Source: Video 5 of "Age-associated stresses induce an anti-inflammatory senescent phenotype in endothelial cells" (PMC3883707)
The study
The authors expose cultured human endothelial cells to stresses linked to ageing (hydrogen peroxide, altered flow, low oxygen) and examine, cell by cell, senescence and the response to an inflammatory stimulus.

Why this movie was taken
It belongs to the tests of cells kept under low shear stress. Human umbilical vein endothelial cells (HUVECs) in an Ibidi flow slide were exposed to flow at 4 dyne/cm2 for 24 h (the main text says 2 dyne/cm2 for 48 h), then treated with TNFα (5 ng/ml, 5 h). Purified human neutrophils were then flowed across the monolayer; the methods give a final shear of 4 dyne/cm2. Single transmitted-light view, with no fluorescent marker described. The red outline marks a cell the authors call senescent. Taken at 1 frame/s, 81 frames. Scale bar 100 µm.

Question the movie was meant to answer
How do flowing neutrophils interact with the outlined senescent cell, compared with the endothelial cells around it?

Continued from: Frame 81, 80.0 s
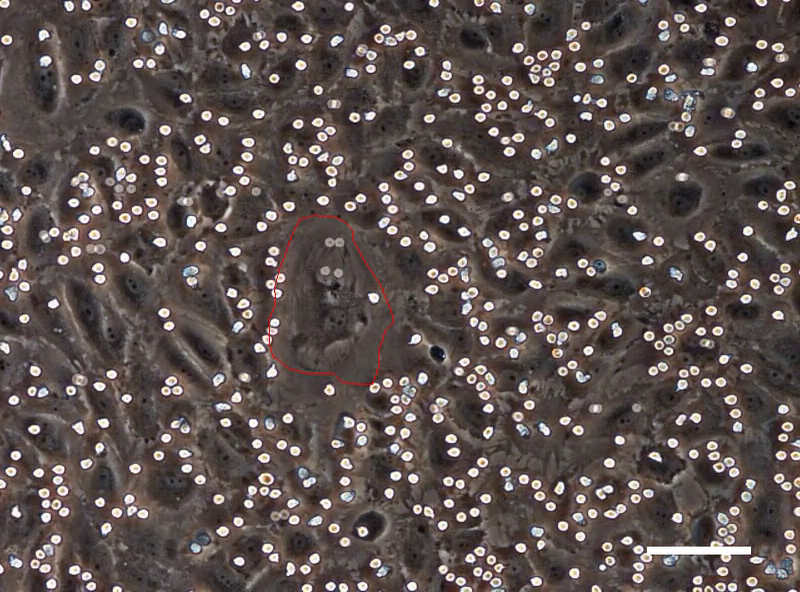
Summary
TNFα-activated endothelium captures flowing neutrophils in steps. In inflamed vessels, selectin bonds brake rolling cells, then chemokine-activated integrins lock them onto ICAM-1. Here, HUVECs carry hundreds of mostly round, attached neutrophils throughout, while the outlined cell holds about three where an equal area elsewhere typically carries about 20.

That cell nevertheless supports rolling. Seven tracked neutrophils cross it without arresting, leaving at about 6, 15, 30, 35, 38, 49 and 61 s. Mean speeds across it are about 10–25 µm/s, with stalls of only 1–2 s (3, 36 and 59–60 s) and leaps of up to nearly 60 µm in a second. Two more, gripped at its upstream edge for over 10 s, let go at 76–77 s and are still rolling over it at 80 s. The neutrophil inside its downstream margin and two on its upstream border hold for all 80 s.

The same neutrophils slow on ordinary endothelium just downstream: the second, third, fourth and sixth crossers drop to about 1 µm/s or less there for roughly 30, 10, 17 and 16 s. All four later let go, so capture is reversible there too.

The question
Partly answered. Neutrophils reach the senescent cell and roll on it, but rarely stay: seven completed crossings, none arrested. The 0, 18, 42 and 64 s frames show its persistently sparse interior, and 80 s shows two rollers on it. Because single neutrophils crossed at 10–25 µm/s and then crept on the next endothelial cells, neither lack of delivery nor unresponsive neutrophils explains the difference well; poor conversion of rolling into stable adhesion, or weaker selectin bonding, is the best reading.

The cell is not non-adhesive, since its inner neutrophil never lets go. The comparison remains weak: one outlined cell, few rollers, no measured arrest rate for neighbours, frequent release from them, and most adhesion completed before filming. Neither senescence nor any adhesion molecule is tested as the cause. In the companion Video 6 another outlined cell holds about six to eight neutrophils against about 23 in an equal area, so sparse loading recurs but varies in degree. Other senescence models show the opposite: progerin-expressing endothelium prolongs neutrophil adhesion (PMC11387759).

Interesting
Some seemingly arrested neutrophils on ordinary endothelium creep about 8–11 µm downstream over 80 s, although the typical advance is only about 3 µm; the senescent cell's inner neutrophil barely moves, and one on its border creeps about 5 µm. This could be very slow rolling or integrin-dependent crawling. I am fairly confident of the movement, not the mechanism. Tracking with β2-integrin or E-selectin blockade, and with flow stopped, would test it.

Just beyond the senescent cell's downstream margin, a neutrophil already partly phase-dark at 0 s steadily loses its bright portion and is almost wholly dark by about 30 s. The change is gradual in one cell, so replacement is unlikely, and a roller passes over it at 45–46 s. It may have passed beneath the endothelium; flat spreading on top is possible. Confidence is moderate. Confocal imaging with labelled neutrophils and VE-cadherin would decide.

Elongated, ordinary-looking cells upstream also carry few neutrophils. Endothelial activation may therefore vary independently of senescence, or local flow may differ. The sparse patch is clear; its cause is not. Staining the same field for senescence markers, E-selectin, ICAM-1 and chemokines, with arrests counted per roller, would separate these.

